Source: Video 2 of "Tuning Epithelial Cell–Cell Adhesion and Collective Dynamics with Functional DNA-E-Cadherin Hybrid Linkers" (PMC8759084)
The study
The authors build a synthetic cell-cell linker in A431D cells, a human epithelial line without its own E-cadherin. The cells express a truncated E-cadherin whose two outer domains are replaced by a SNAP-tag, with mCherry on the intracellular side. Benzylguanine-tagged DNA anchor strands bind the SNAP-tag and carry two complementary linker strands that can pair between neighbouring cells.

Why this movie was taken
One linker strand carries an extra 15-nucleotide single-stranded overhang (toehold) and the dye Atto647N. An invader strand complementary to that strand, including the toehold, is added in 10-fold excess during live confocal imaging. Cyan: SNAP-E-cadherin-mCherry. Red: DNA linker-Atto647N. Overlap looks whitish. Single merged panel; printed clock from 0.00 to 8.75 min, 36 frames, so about 15 s apart. The matching figure gives invader addition at 1.8 min; that this holds for this exact movie is assumed. The scale bar is unlabelled, probably 50 µm as in the figure.

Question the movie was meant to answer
What happens to the DNA linker signal, the E-cadherin signal and the cells after the invader strand is added, where, and how fast?

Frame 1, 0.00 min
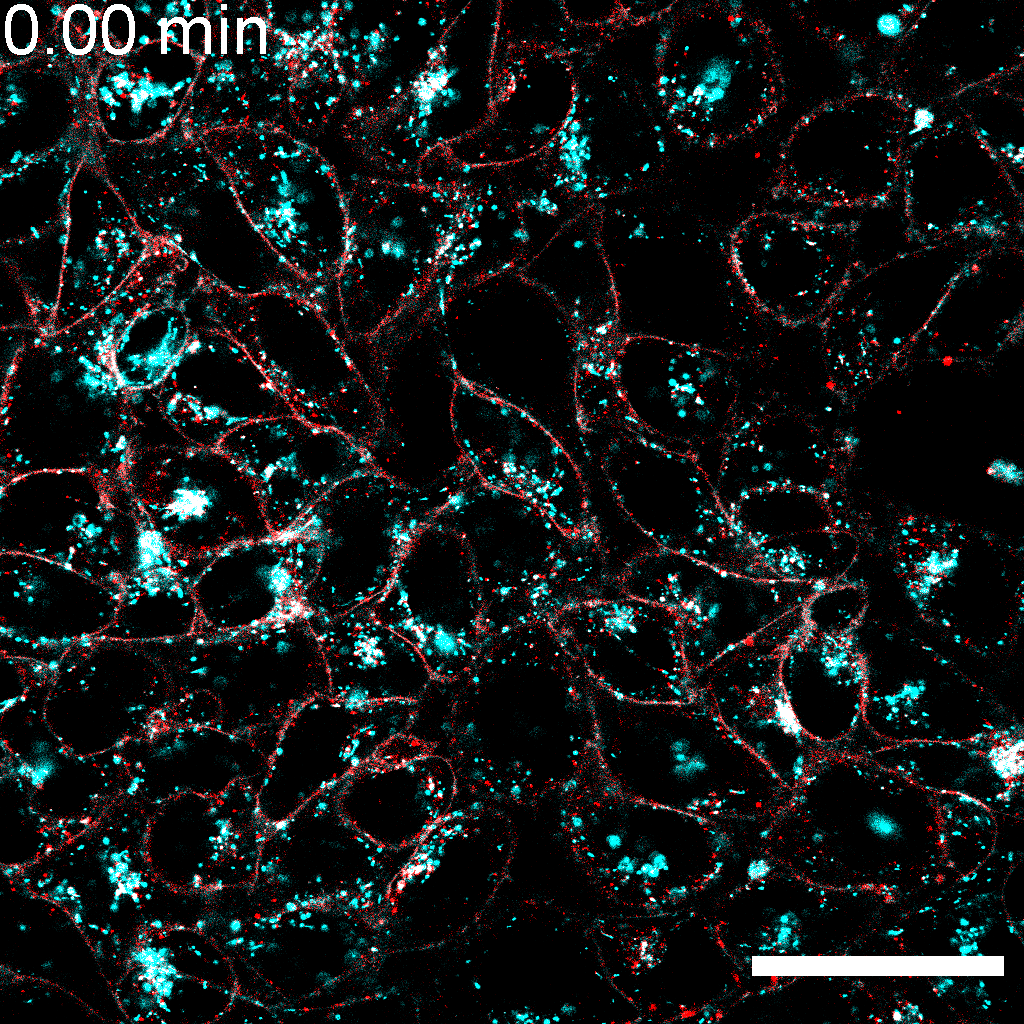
These A431D epithelial cells have no E-cadherin of their own, so DNA takes over the adhesive part of the molecule. Each cell makes a truncated E-cadherin whose outer domains are replaced by a SNAP-tag. Its remaining cytoplasmic side bears mCherry and, if the tail works as in native E-cadherin, should couple through catenins to actin. Benzylguanine-DNA anchors on the SNAP-tag hold linker strands that can pair across the gap between neighbours. The experiment tests whether that bond can be undone on command: an invader should bind the 15-nucleotide toehold, then displace the paired strand by branch migration, with Atto647N showing where the linker goes.

At this point, before the assumed addition time, the linker is loaded. Atto647N traces thin, mostly continuous cell borders, where it overlaps with mCherry, as expected if DNA sits on surface receptors. Overlap alone cannot show that strands are paired between cells. Much mCherry lies in puncta and clusters inside the cells, probably secretory and endo-lysosomal pools. Many lack Atto647N, but some carry both, suggesting that linker-bearing receptor has already been internalised; that DNA would probably be shielded from the invader. The cells form a nearly closed layer, with a few dark areas that are either gaps or weakly expressing cells.

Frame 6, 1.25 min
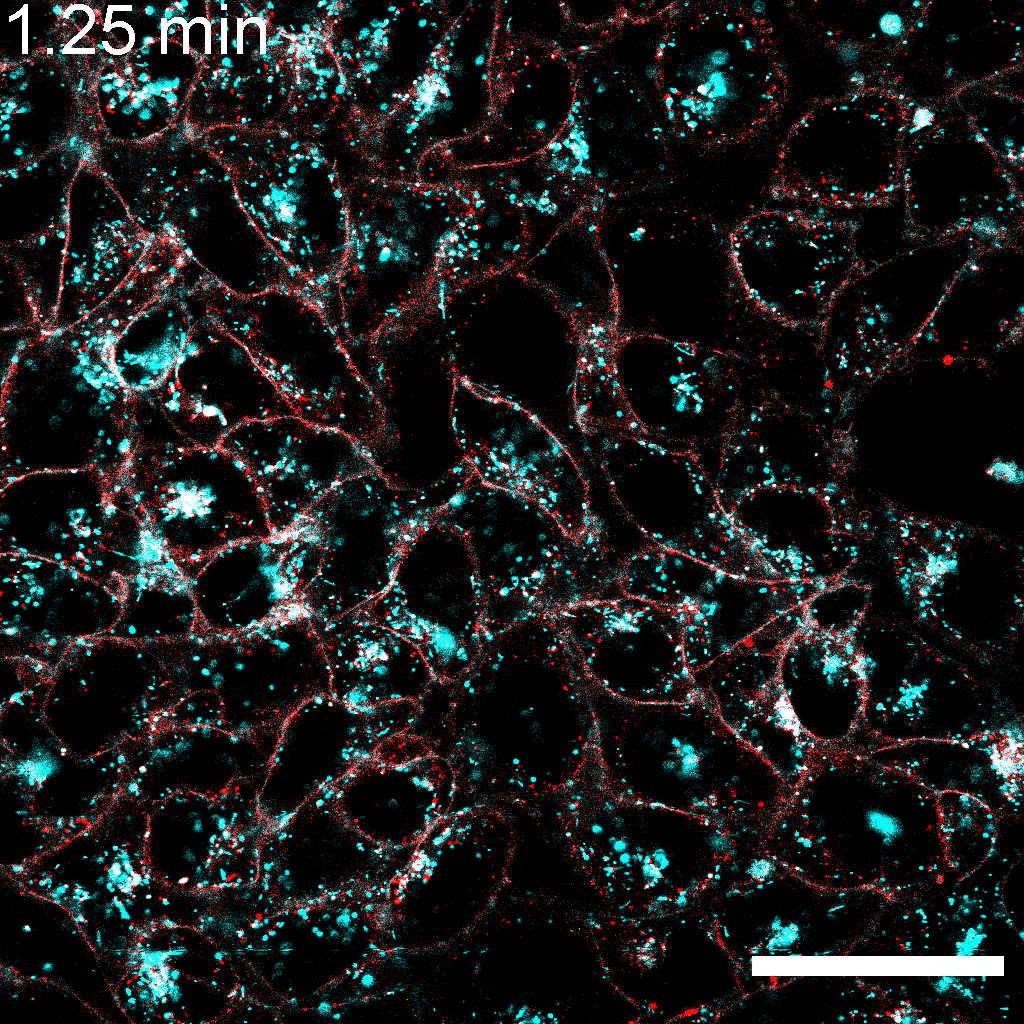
The DNA-loaded junctions hold their linker over this interval, which gives the experiment its baseline before the assumed invader addition. Across six scans, Atto647N stays on the same cell borders together with mCherry and even brightens by about a tenth, and neighbouring cells keep their shapes and contacts. Spontaneous linker release, receptor uptake and bleaching are therefore all too slow to empty the membrane within about a minute. A sharp drop later would need another cause, although this stretch does not control for the disturbance of adding liquid.

The cell interiors are not static: mCherry away from the borders rises by about 13%, Atto647N there rises too, and round vesicles begin to show over formerly dark, probably nuclear, regions. The optical section may be sliding slowly to another height in the cells, or vesicles may be moving into it; either way this trend starts without invader. The puncta also rearrange from scan to scan, probably by vesicle transport along the cytoskeleton, and at 15 s spacing individual carriers cannot be followed reliably. Some of these compartments still carry both labels, so the internal linker pool persists.

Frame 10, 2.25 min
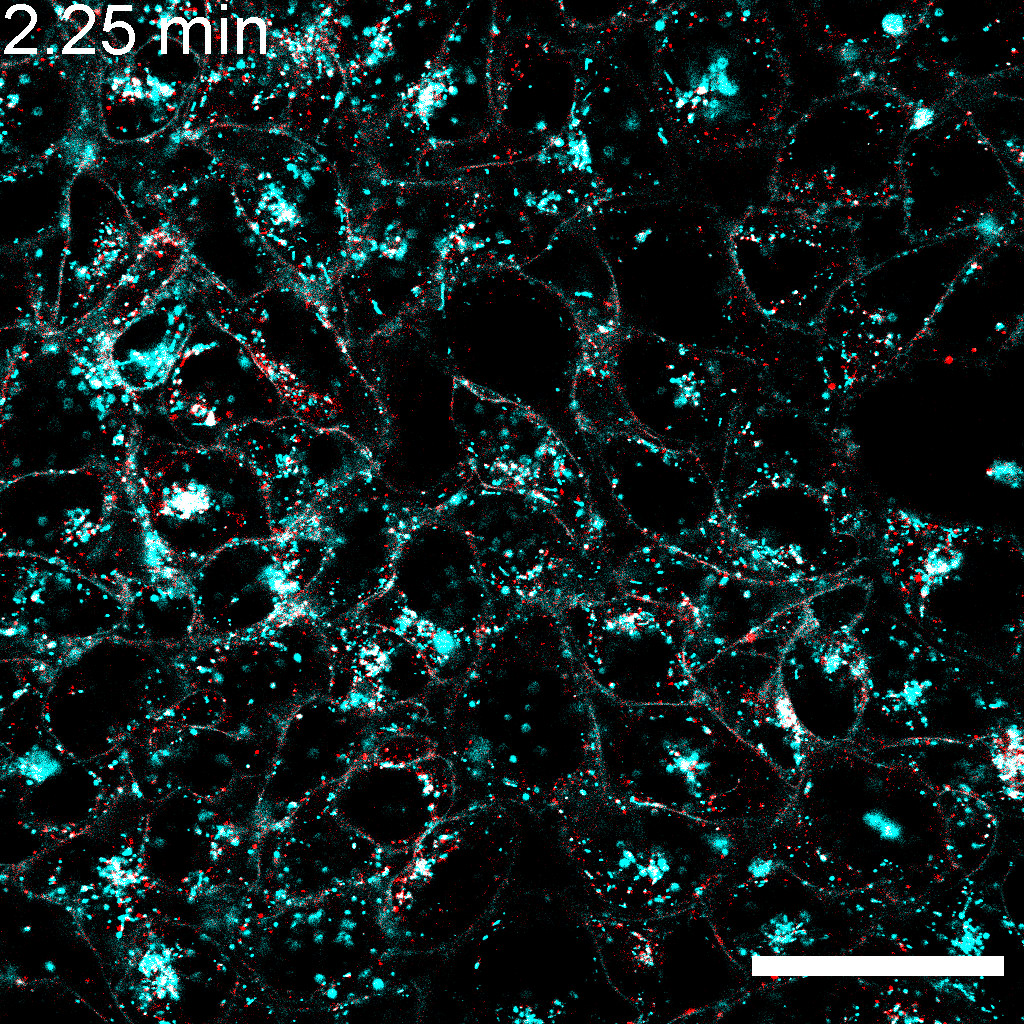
The DNA linker is leaving the cell surface, and fast: Atto647N on the borders holds through 1.75 min, loses roughly half or more of its signal in every part of the field by 2.00 and thins further by 2.25. That onset fits the assumed addition at 1.8 min. In solution, displacement already nears its top rate with toeholds of about 6 nucleotides (PMC12562861), and on a DNA-coated surface branch migration plus release took about a millisecond (PMC4937388). The invader therefore probably displaces the labelled strand, which diffuses away as a soluble duplex, and mixing and binding set the pace. Because the dye itself is lost, that strand must come off its surface attachment, not merely unpair from the neighbouring cell's strand.

The receptor stays: mCherry still outlines the same borders, so wholesale uptake is not the cause. Bright double-labelled compartments inside the cells keep their dye, which argues against bleaching and supports their being shielded from the invader. Scattered Atto647N spots with little mCherry become fewer, so many of those probably sat on reachable membrane. A clear minority of the border linker remains, perhaps unreacted or not yet reached. Neighbours have not visibly separated, so any mechanical response lags behind linker release.

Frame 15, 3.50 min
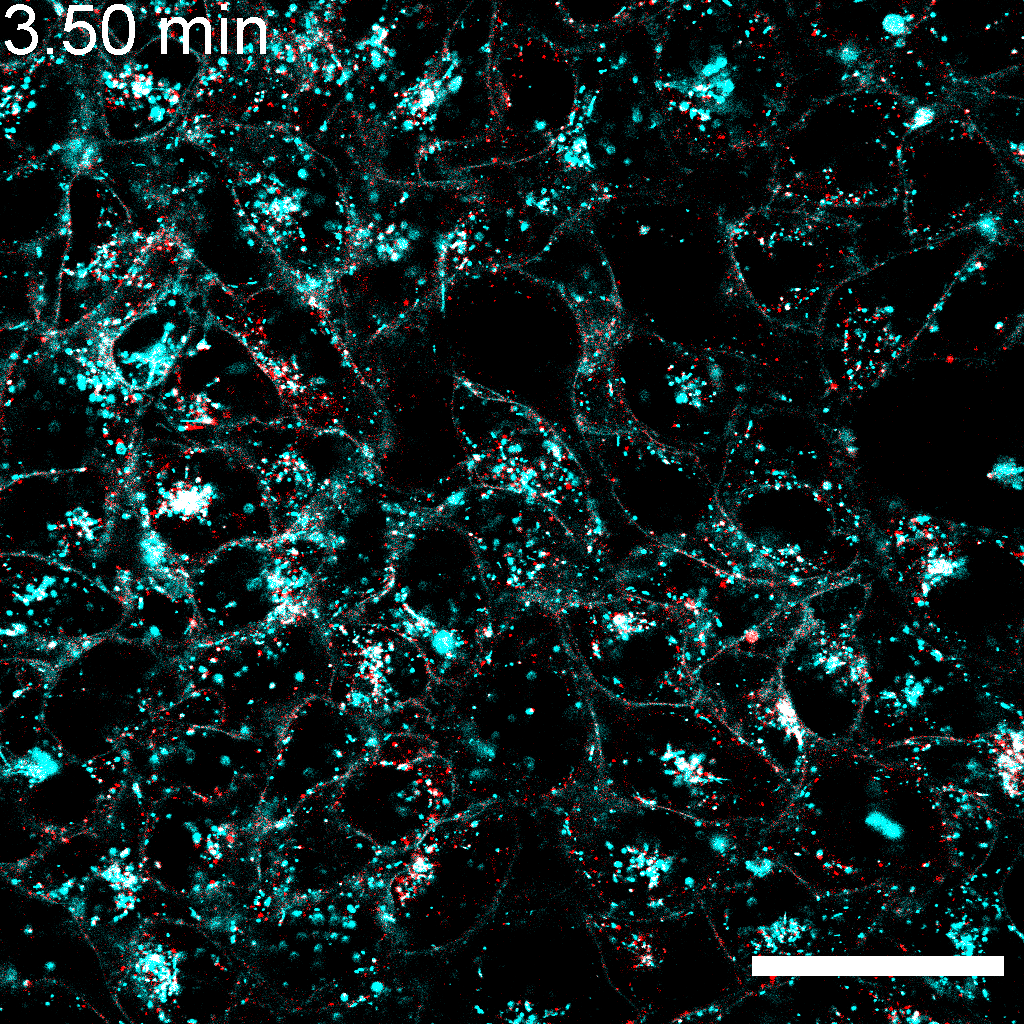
The release has moved from its fast phase into a slow tail. Most of the lost Atto647N left the borders in the scans just after 1.75 min, and what remained at 2.25 thins by roughly another fifth through 3.50. With invader in 10-fold excess, most accessible linker has probably already reacted. The remainder may be strands in tight clefts that invader reaches slowly, unreactive strands, or vesicles just beneath the membrane.

The receptor still marks the same contacts with mCherry, but the borders stand out less because the neighbouring cytoplasm gains haze and puncta. Receptors freed from their partners could be spreading out of the contacts, yet this brightening climbs at the same rate as before the assumed addition, which favours a gradual change of optical section or vesicle supply over an effect of unlinking. Inside the cells, double-labelled clusters stay bright while their puncta rearrange, so trafficking continues and the internalised linker remains protected.

Neighbours have not pulled apart and existing gaps have not clearly widened. More than 1.5 min after the assumed addition, attachment to the substrate, other adhesions or slow cytoskeletal relaxation probably keep the layer's shape, so unlinking need not mean immediate separation.

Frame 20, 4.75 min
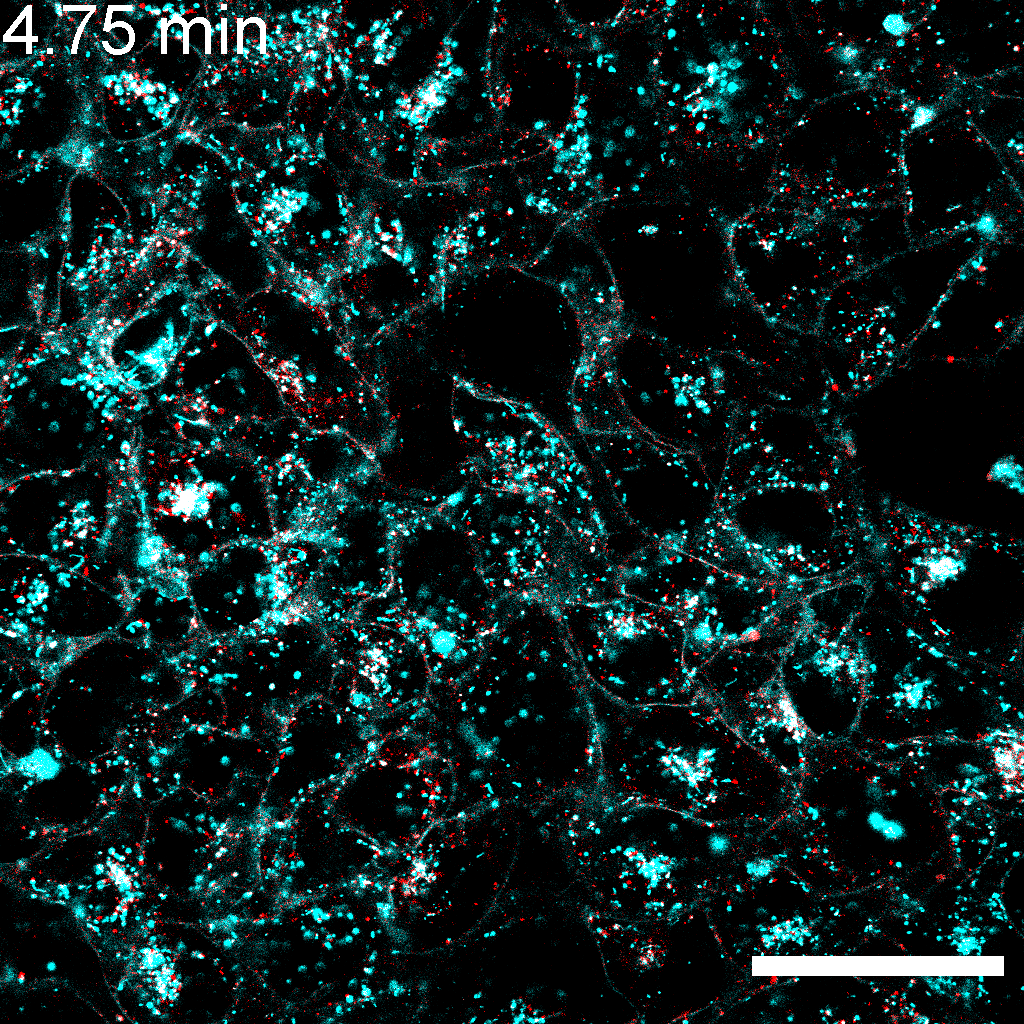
The system is nearing a stable unlinked state. Between 3.50 and 4.75 min the faint Atto647N left on the borders thins only a little more, and its level relative to the receptor has nearly levelled off. The reachable linker has probably almost been used up, and the remainder is mostly strand the invader cannot reach or displace.

The double-labelled clusters beside the dark, probably nuclear, regions stay bright nearly 3 min after the assumed addition, though their puncta keep shuffling. Any linker recycled to the surface would meet excess invader and be stripped, so this pool is probably exchanging with the surface only slowly, as expected for late endosomes or lysosomes.

mCherry still draws the same contacts, while haze and puncta inside the cells go on increasing at the rate seen before the assumed addition. With no acceleration after unlinking, freed receptor spreading off the contacts is not needed to explain it. Borders alone do not prove adhesion, since two unlinked membranes lying side by side would look the same. Cells hold their shapes and gaps have not clearly widened, so there is still no visible mechanical response.

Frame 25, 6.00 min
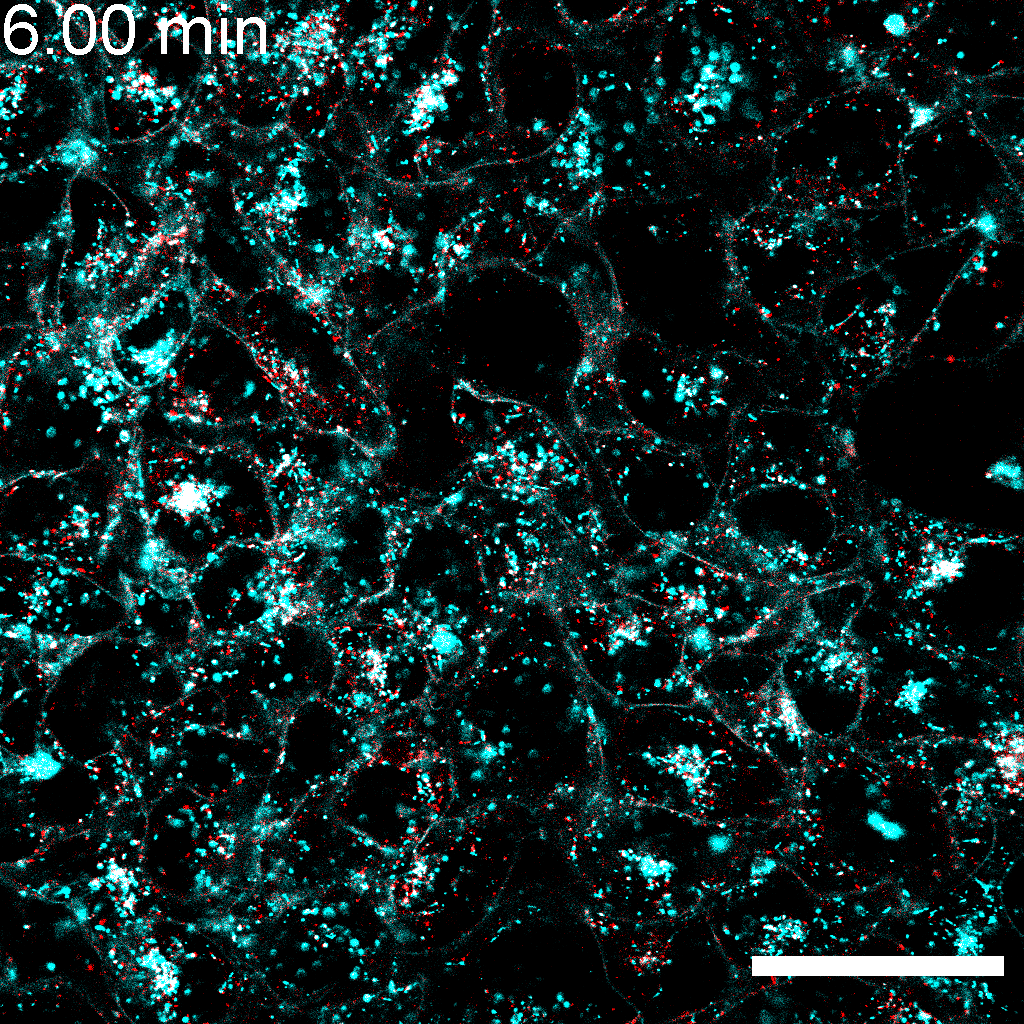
The unlinked state persists: more than 4 min after the assumed addition, Atto647N has not returned to the borders, and the faint remainder shows little further loss. Displacement is therefore effectively one-way here. The invader probably occupies the toehold and the domain it needs to re-pair, so the released strand cannot readily rebind its anchor, and it is also diluted in the medium.

Inside the cells, bright double-labelled clusters persist, but some small Atto647N puncta carry little visible mCherry. They may be endosomes with too little receptor to detect, or DNA separated from the receptor's mCherry-bearing tail during degradation. The elongated cell near the bright cluster already held such puncta before the assumed addition, so uptake of freed duplex is not needed to explain them.

mCherry still marks the contacts, while receptor-bearing puncta and haze keep becoming more numerous inside the cells. Atto647N spots increase with them by a few percent, mostly where mCherry is present too. Such a joint rise suggests that more of the existing vesicle pool is entering the optical section, although transport or uptake could add to it. Neighbours show no clear retraction, so loss of the DNA bond has still not visibly reshaped the layer.

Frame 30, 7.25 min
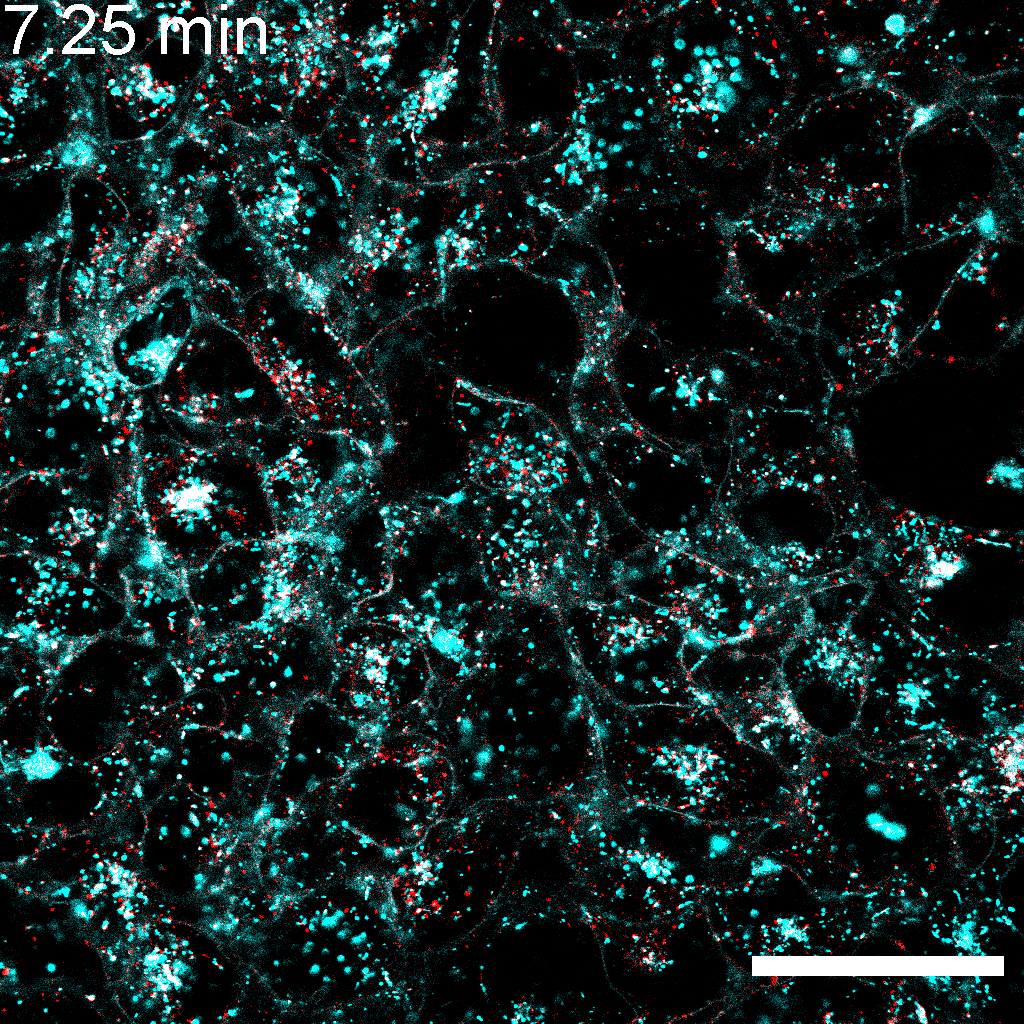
The unlinked state holds for more than 5 min after the assumed addition, with no new phase: mCherry still marks the cell borders, and the faint Atto647N there neither recovers nor clearly declines. Losing its DNA partner therefore does not visibly trigger rapid bulk endocytosis of the receptor. In other epithelia, junction proteins had moved from contacts into the cell after 1 h of calcium depletion (PMC1444913), so slower uptake would be missed here.

The internal compartments keep reshuffling, and puncta and haze carrying mCherry continue their gradual rise. The bright double-labelled cluster beside a nucleus persists, so its DNA remains retained and shielded. In one elongated cell nearby, Atto647N-dominated puncta vary from scan to scan without a clear net increase beyond the general one, so uptake of released DNA gains no support. Large round vesicles in several cells also change sharpness and show over formerly dark regions, as a slowly shifting optical section would produce.

Neighbours keep their outlines and the large gap does not visibly widen, so the layer still shows no retraction.

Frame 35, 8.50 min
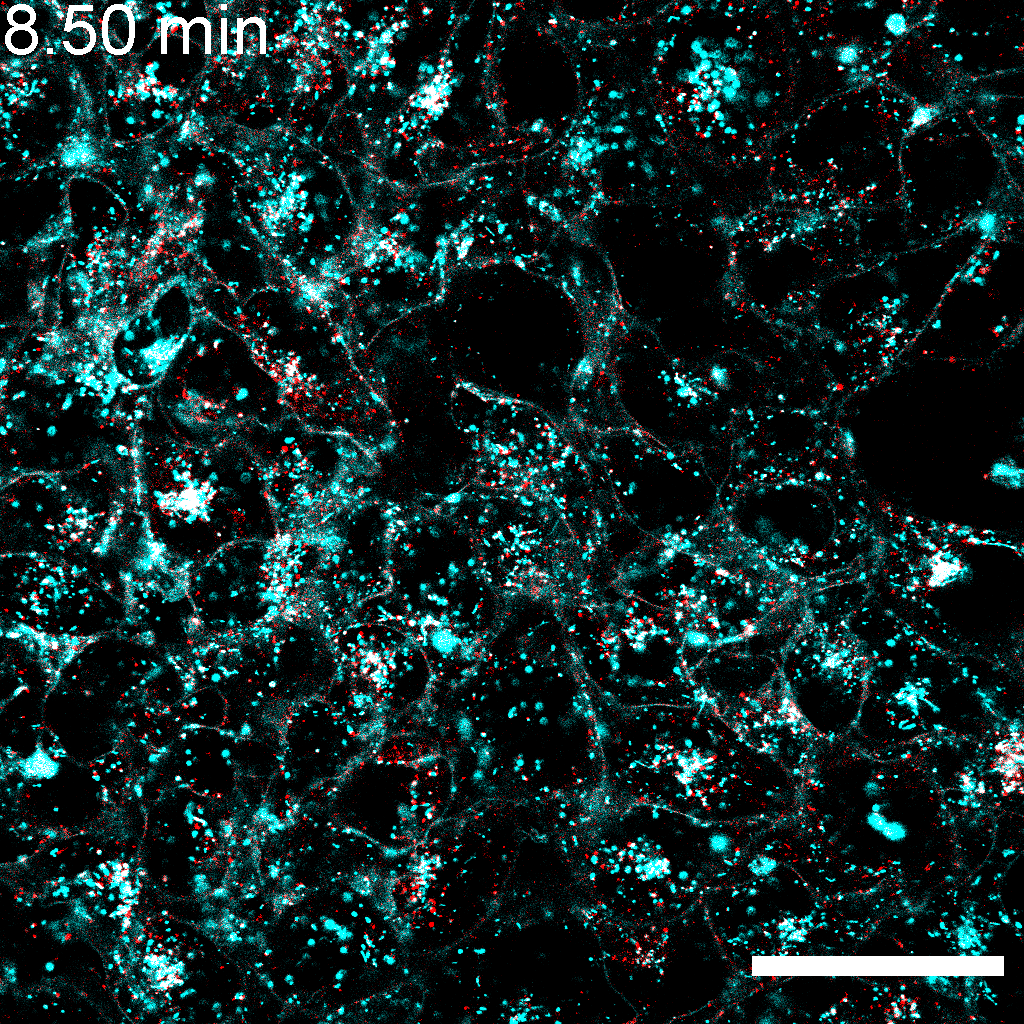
The unlinked state holds to nearly 7 min after the assumed addition: Atto647N does not return to the borders, while mCherry still outlines most of them. Contacts in the middle of the layer stand out less as mCherry haze and puncta build up beside them, and some membranes have shifted slightly. A slowly changing optical section could do this, and so could a modest move of receptor away from contacts, but the change has no abrupt phase.

Vesicle traffic continues without its DNA bond. Double-labelled clusters reshuffle but stay bright, so internalised linker is still retained. The Atto647N-rich puncta in the elongated cell persist without clearly multiplying, which gives no support to ongoing uptake of released duplex. In another cell, large mCherry vesicles look more tightly grouped, through transport or a shifted optical section.

Neighbours still show no coordinated retraction, and the large gap keeps its outline. Most linker thus left within about half a minute and the rest in a tail lasting minutes, whereas any separation of the layer needs longer, or perhaps a pulling force this movie does not apply.

